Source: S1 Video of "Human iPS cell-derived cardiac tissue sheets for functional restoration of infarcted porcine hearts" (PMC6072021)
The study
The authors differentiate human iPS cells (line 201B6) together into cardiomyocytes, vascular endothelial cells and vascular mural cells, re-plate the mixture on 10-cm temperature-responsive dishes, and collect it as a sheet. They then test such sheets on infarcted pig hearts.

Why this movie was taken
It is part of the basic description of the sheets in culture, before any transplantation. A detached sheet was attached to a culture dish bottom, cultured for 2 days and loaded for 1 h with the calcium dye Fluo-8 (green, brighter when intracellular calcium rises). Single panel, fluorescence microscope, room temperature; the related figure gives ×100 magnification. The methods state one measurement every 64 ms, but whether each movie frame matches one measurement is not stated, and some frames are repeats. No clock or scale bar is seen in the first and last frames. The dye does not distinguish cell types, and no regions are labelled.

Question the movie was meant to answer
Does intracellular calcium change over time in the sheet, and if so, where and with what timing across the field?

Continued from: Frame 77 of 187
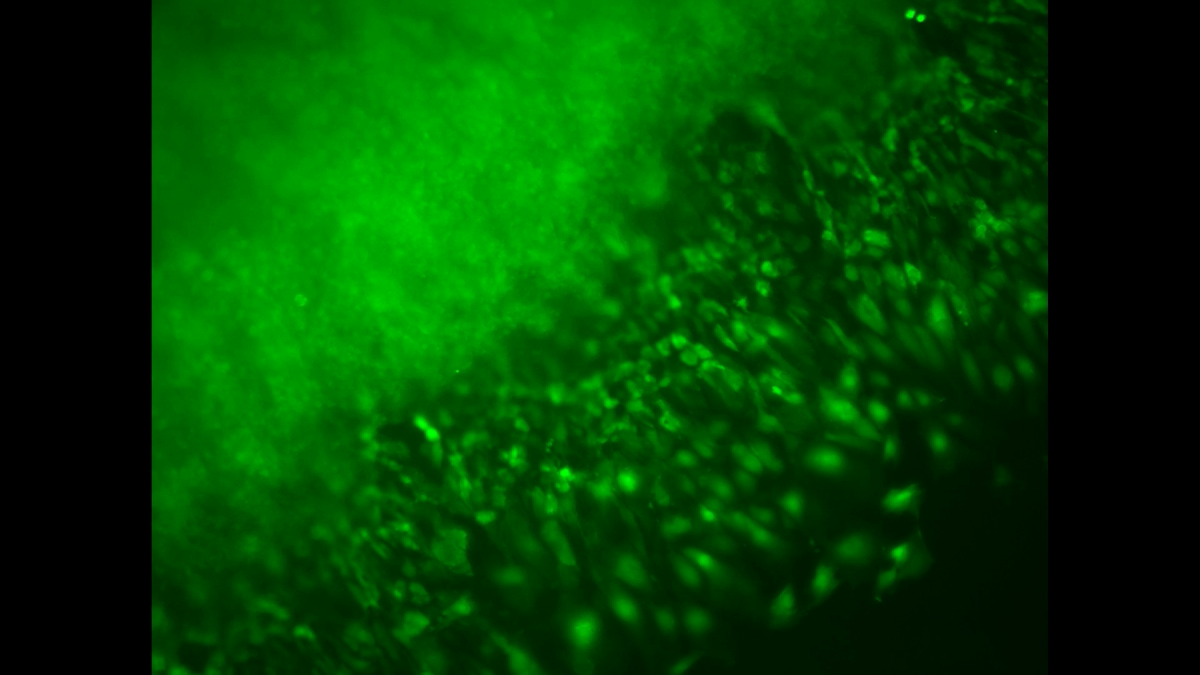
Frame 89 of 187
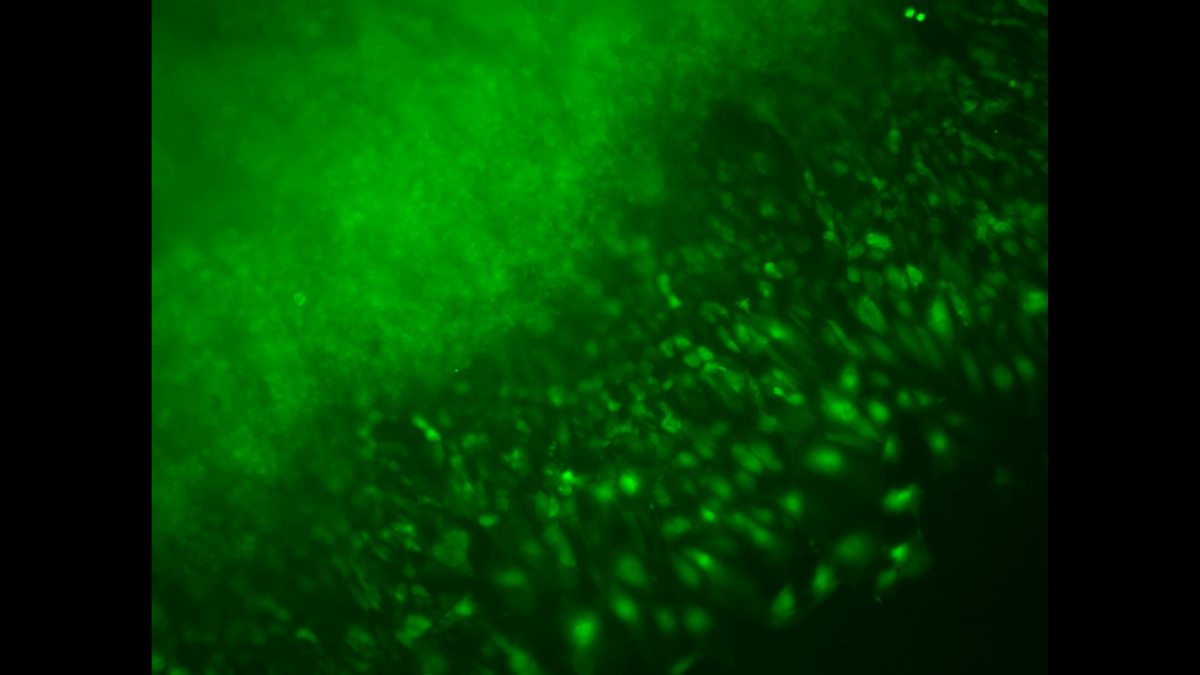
The cardiomyocytes are in the slow late phase of calcium removal, bringing the second beat back toward diastole. Fluo-8 signal falls gradually through the dense sheet, the curved strand and the small packed cells along the whole margin, with no new rise. As cytosolic calcium drops, SERCA and the sodium-calcium exchanger generally work more slowly, and calcium coming off buffers, including Fluo-8 itself, can stretch the tail further.

The second half of the mechanical recoil happens early in this interval: inner margin cells move back to near their resting places within about six frames, when the margin still holds roughly a third of its calcium rise. Relaxation thus starts late but finishes before the calcium tail, a pattern also reported in other iPS-derived cardiomyocytes (PMC5754453). Early here, tissue position and calcium match those seen just after the first beat's sudden drop, but about 14 frames later in the beat; about that many frames are therefore probably missing from the first.

As their neighbours fade, some cells within the inner outgrowth stay bright, like the large outermost cells. Responders and non-responders therefore seem to be intermingled here, though heavily loaded cardiomyocytes could look similar.

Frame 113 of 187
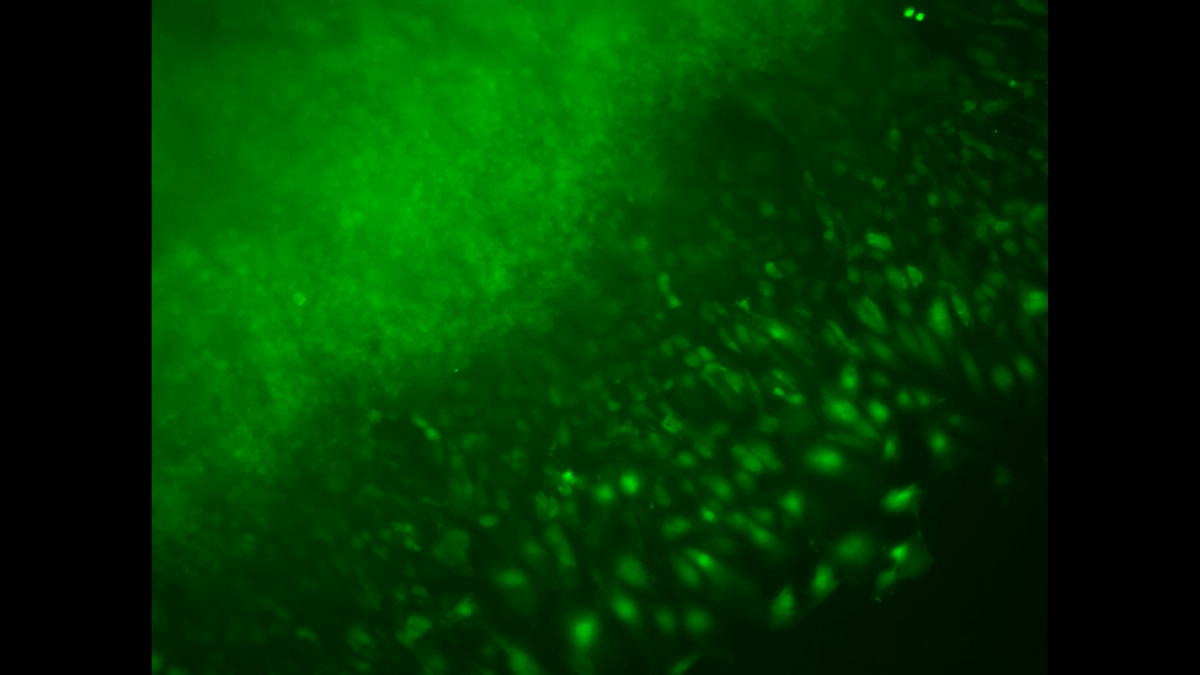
The cardiomyocytes have almost completed their second return to diastole and have not fired again. Fluo-8 fades gradually in the small packed cells along the whole margin, many of which sink into the background, while the dense sheet loses little of its glow. The decline slows toward the end, as expected when clearance nears balance with resting calcium leak and entry. Cells hardly shift, so the tissue is mechanically relaxed.

More than 50 frames have passed since the second upstroke began. Only about 42 separate the first two upstrokes in the movie, but adding the roughly 14 frames probably missing from the first beat makes that gap about 56, so this long rest does not by itself suggest an irregular pacemaker.

Most outermost cells and scattered cells of the inner outgrowth stay bright and steady. Three neighbouring cells at the outer rim behave differently: their Fluo-8 signal has crept up since the start, by about a tenth to a fifth, rising through systole and diastole alike. This suggests a slow calcium rise in non-beating cells, perhaps passed among neighbours, although Fluo-8 signal could also drift with dye handling.

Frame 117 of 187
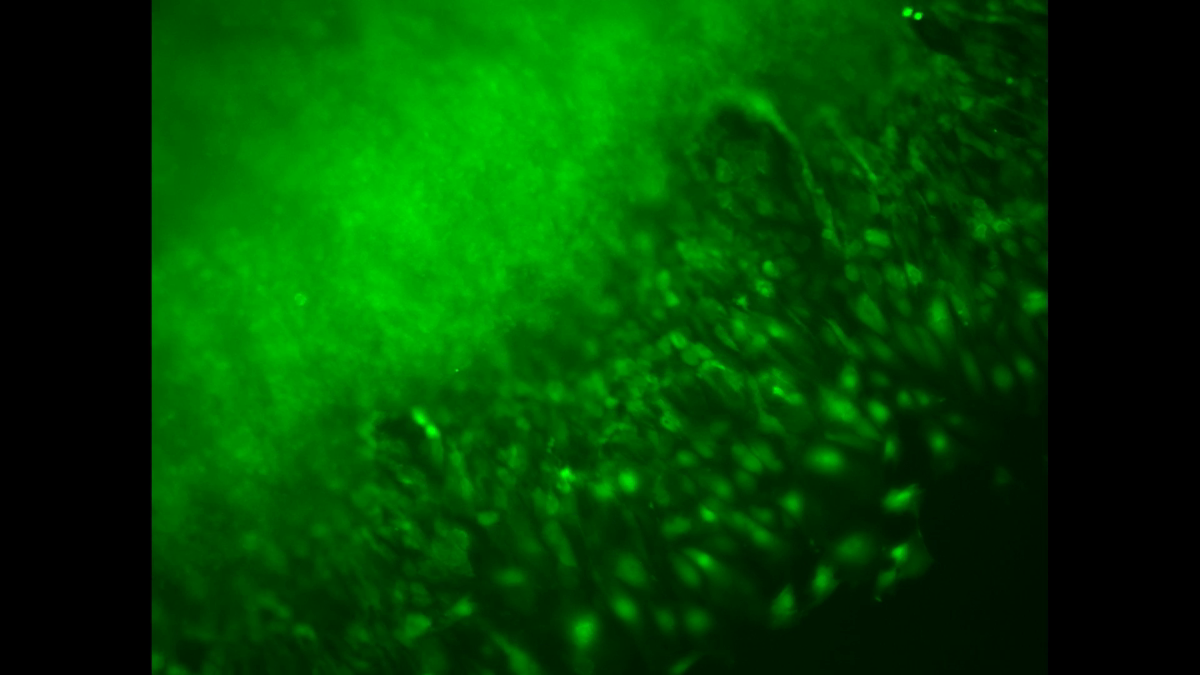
The cardiomyocytes fire a third time, and calcium again reaches the strand's side before the far side. After one unchanged frame, Fluo-8 jumps in the curved strand, in the small packed cells around and beyond it and in the sheet beside it; the far part of the sheet and the far margin rise only faintly. Following another apparent repeat, the sheet brightens further and the far margin lights up strongly.

The lead again runs across both the dense sheet and the thin margin, so visibility alone explains it poorly, favouring excitation that starts near the strand or enters there. Slower calcium release in the far cells remains possible. Inner margin cells begin to move toward the sheet in the first step and move farther in the second, so shortening follows closely on the calcium rise.

This upstroke comes about 55 frames after the second, close to the roughly 56 estimated for the first gap once its missing images are allowed for. Spontaneous beating therefore looks regular so far. The large outermost cells take no part in this third upstroke, as before.

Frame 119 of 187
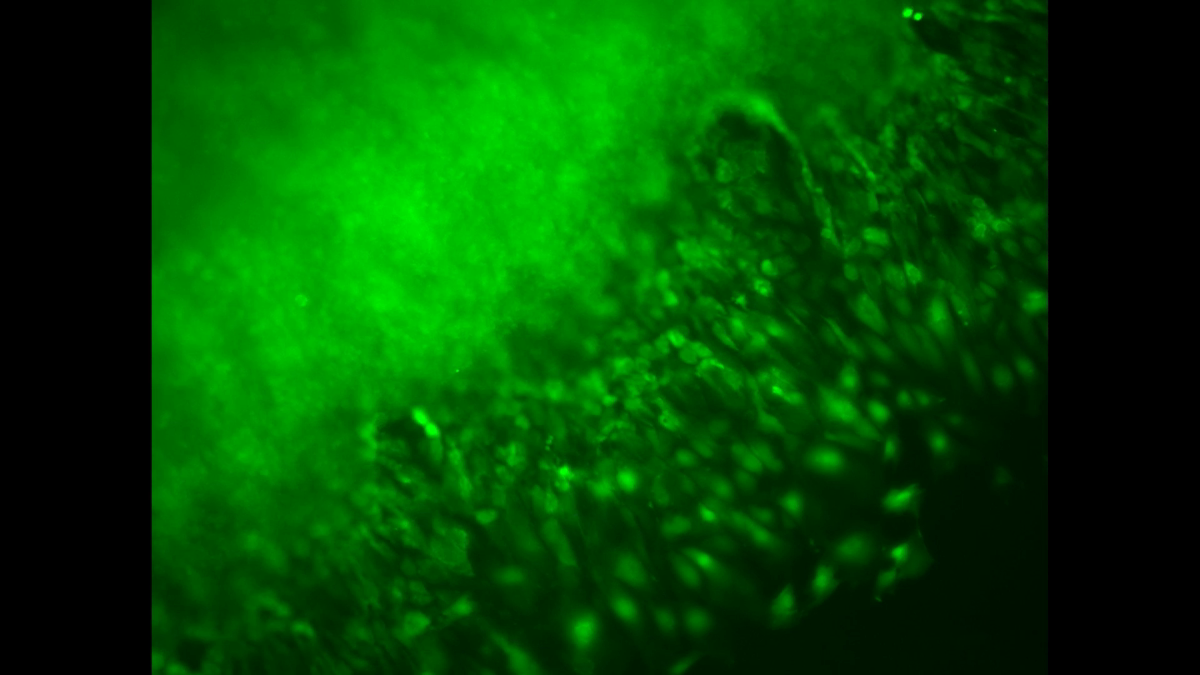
The third calcium transient is still climbing, and contraction is well under way. After one unchanged frame, probably a repeat, Fluo-8 brightens in a single step across the dense sheet, around the curved strand and in the small packed cells along both stretches of margin. No new region joins, so the already recruited cardiomyocytes are still gaining calcium faster than they clear it, as in the first two beats.

Inner margin cells move farther toward the sheet and the strand's arch changes shape, while the outermost cells stay put. Shortening therefore builds along with the calcium rise rather than waiting for its peak, as expected when calcium binds troponin C and recruits more and more cross-bridges. The movement matches the second beat's in direction and size, so force generation is as repeatable as the calcium signal.

The large outermost cells still hardly change in brightness, so this rise is not a general increase in illumination.

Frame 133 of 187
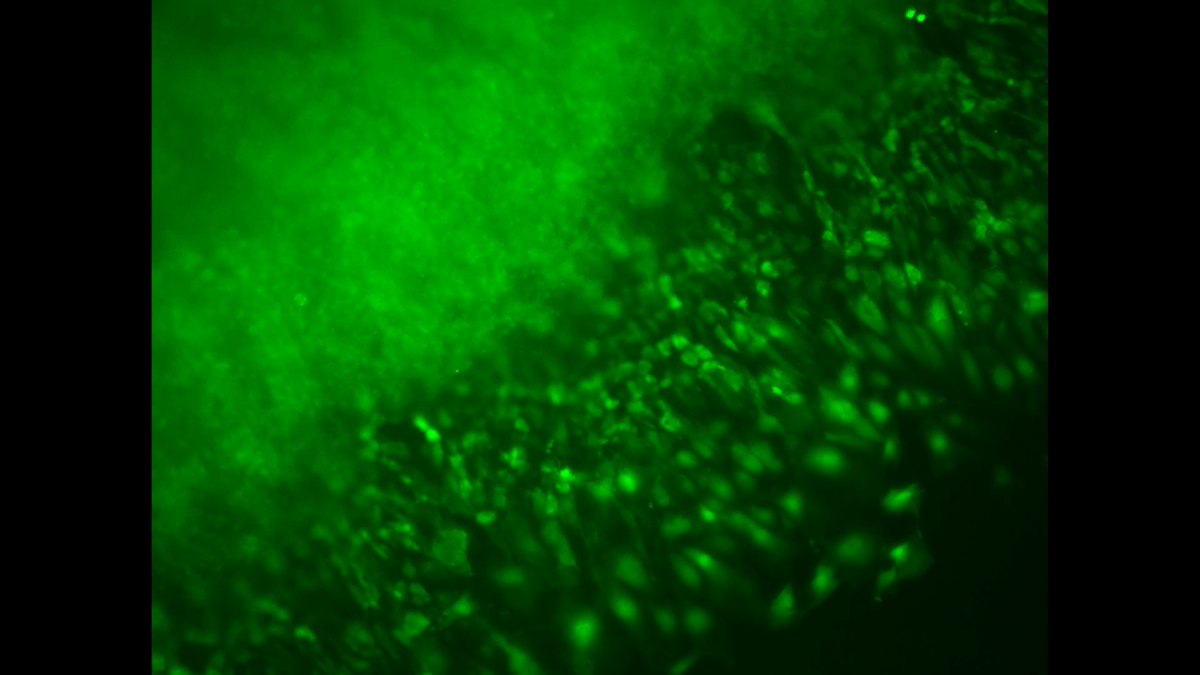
The third transient has peaked, and the cardiomyocytes have switched from net calcium release to net removal. Fluo-8 signal in the dense sheet climbs a little further, reaches its maximum soon after the previous note, then falls stepwise. The small packed margin cells stay bright slightly longer before they too dim, as in the second beat, perhaps because they were recruited or released calcium later, although movement through focus could add to this.

Recoil again trails calcium at first. Inner margin cells reach their farthest point toward the sheet only after its calcium has begun to fall, then move back outward step by step and have covered well over half of the way by the last frame, while the curved strand loses its arch and most of its glow progressively. The second beat followed the same order at a similar frame count after its upstroke, as expected while cross-bridges keep holding force past the calcium peak.

The large outermost cells remain steady through this peak and fall.

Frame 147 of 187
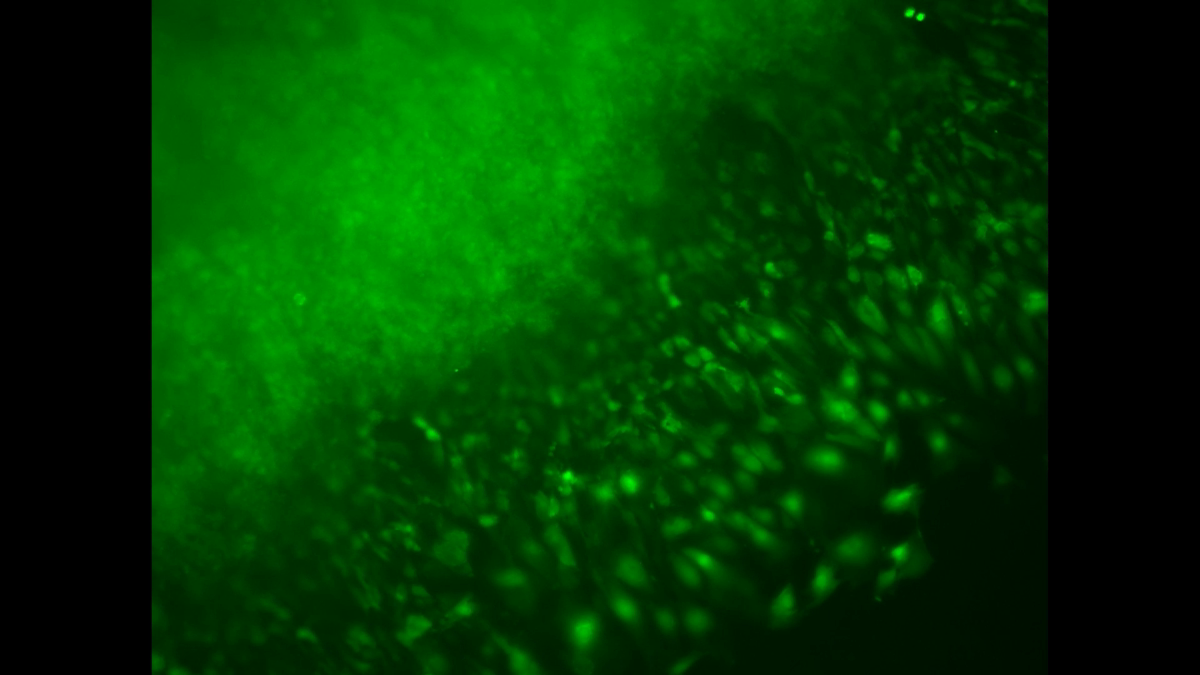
The cardiomyocytes are in the slow part of their third recovery, pumping calcium back into the sarcoplasmic reticulum and out of the cell while the tissue settles. Fluo-8 signal falls gradually through the dense sheet, around the curved strand and in the small packed cells along both stretches of margin, many of which sink toward background. Inner margin cells complete their recoil in the first few steps, while the margin still holds about a third of its calcium rise, so the calcium tail again outlasts mechanical relaxation.

No responding group visibly brightens again during this fall. That argues against a large early after-release or a separate rhythm among the responders, although small local releases would be hard to see at this magnification. It fits coupled cells recovering together and refilling their stores before the next beat.

About 30 frames after its upstroke, this beat has reached much the same stage as the second did, so their time courses look alike. Most large outermost cells stay bright and nearly steady, as do some cells scattered among the fading ones.

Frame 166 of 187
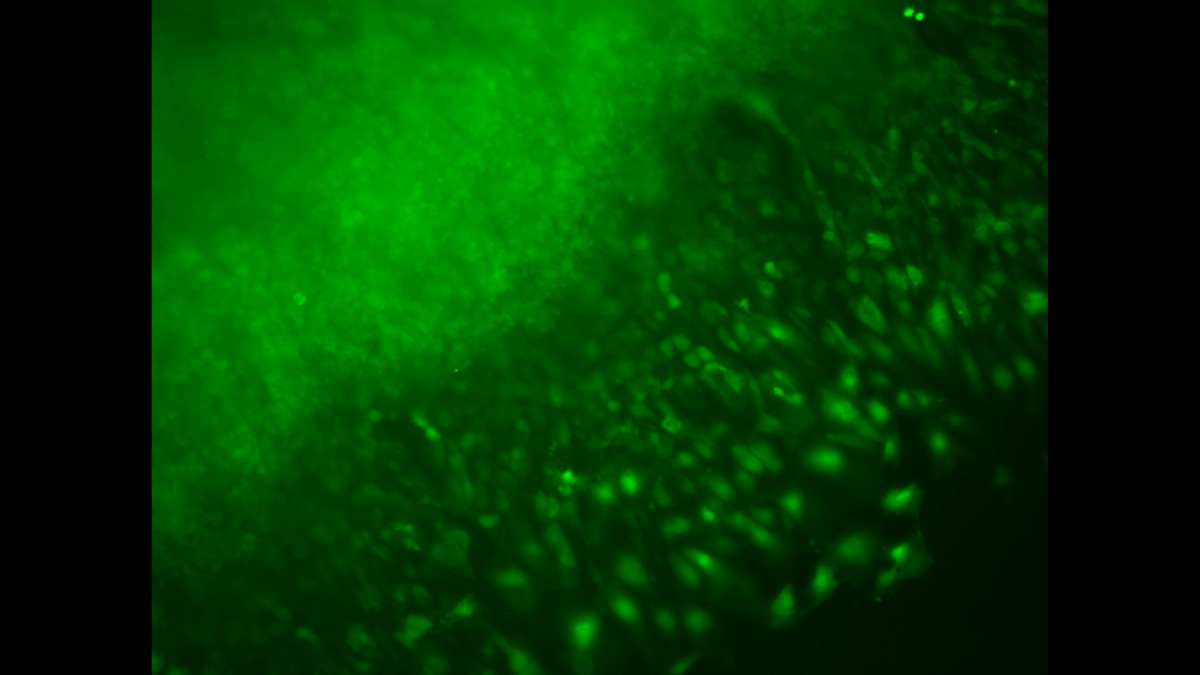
The cardiomyocytes finish their third return to diastole and then begin a fourth beat, again from the strand's side. Fluo-8 signal first drifts down in the small packed margin cells and almost levels off, as calcium removal approaches balance with leak and entry. Then, in the last step, calcium jumps along the curved strand, in the outgrowth around it and in the sheet beside it, rises less in the middle of the sheet, and barely changes in the far sheet and farthest margin.

The strand brightens along its relaxed outline, before neighbouring cells visibly shift, so this is calcium release rather than tissue moving into focus. The lead has now recurred in all four beats, and it grades through the dense sheet as well as the thin margin, strengthening the idea that excitation starts near the strand or enters there.

This upstroke comes roughly 51 frames after the third, following gaps of about 56 (allowing for missing images) and 55, so beating is fairly regular, with this beat slightly early. Most large outermost cells stay steady.

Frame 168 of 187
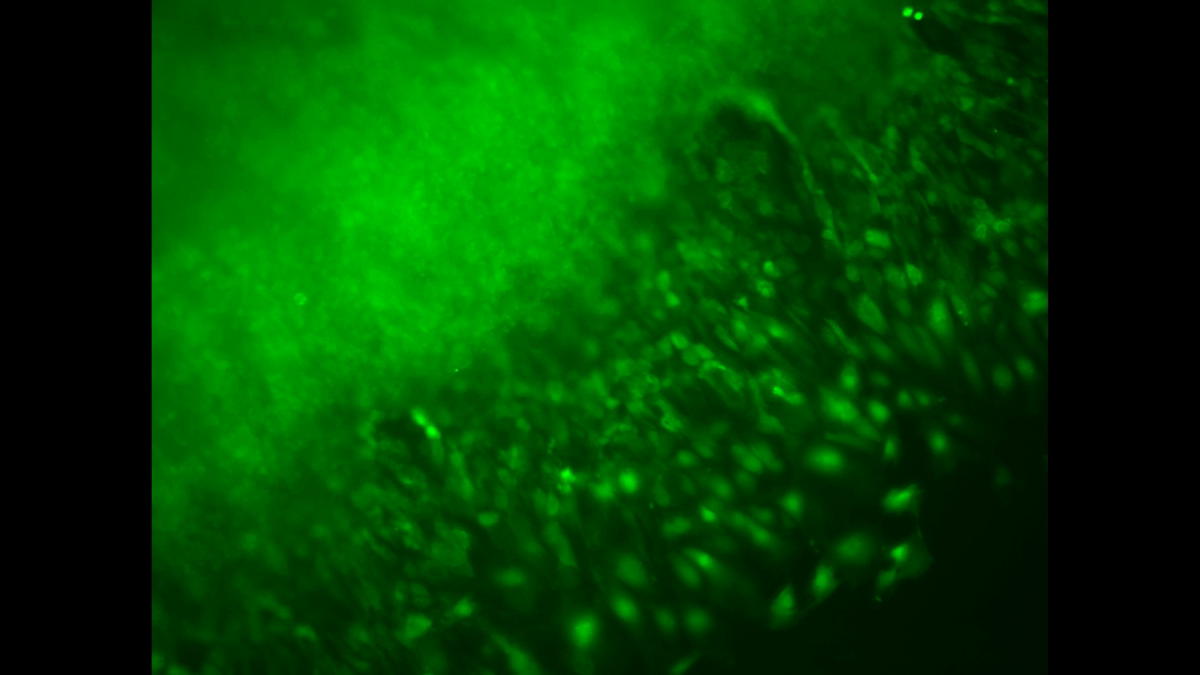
The fourth beat has now spread from the strand's side to the rest of the responding tissue. After one unchanged frame, probably a repeat, calcium rises in a single step across the dense sheet and in the small packed cells along the whole margin, including the far stretch that was near resting level when the strand lit up. The far margin has now followed the strand in all four upstrokes and has never failed to fire. This one-to-one capture fits reliable gap-junction conduction from a consistent side, although slower calcium release in the far cells could also delay their brightening.

Inner margin cells move toward the sheet, about a third of the way they travelled in earlier beats, so shortening has started; so small a shift cannot explain the broad Fluo-8 rise. The large outermost cells neither brighten nor move appreciably, and so have stayed out of a fourth upstroke.

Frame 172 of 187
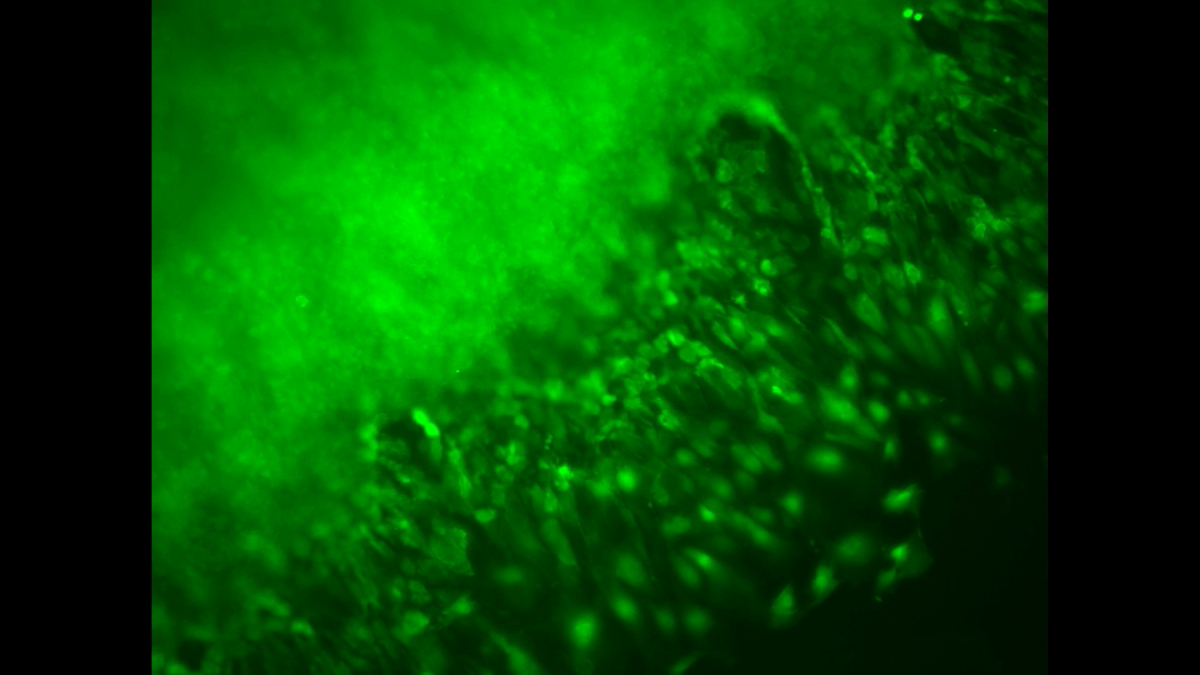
The fourth calcium transient is still climbing, and the cardiomyocytes are probably generating force. Fluo-8 brightens in two successive steps, each after an unchanged frame, across the dense sheet and in the small packed cells along the whole margin, with no new region joining. If each distinct image were one 64-ms measurement, which is not stated, the rise would already have lasted nearly 0.2 s. That is too long for normal conduction across so small a field, so slow release and calcium diffusion within the cells, at room temperature, probably set most of this climb.

Inner margin cells, including a bright pair at the sheet's edge, shift slightly toward the sheet, and the curved strand's arch changes shape. This again fits shortening after calcium starts to rise, though refocusing may sharpen some cells. The large outermost cells stay nearly steady and in place, so the rise remains confined to the same responding population.

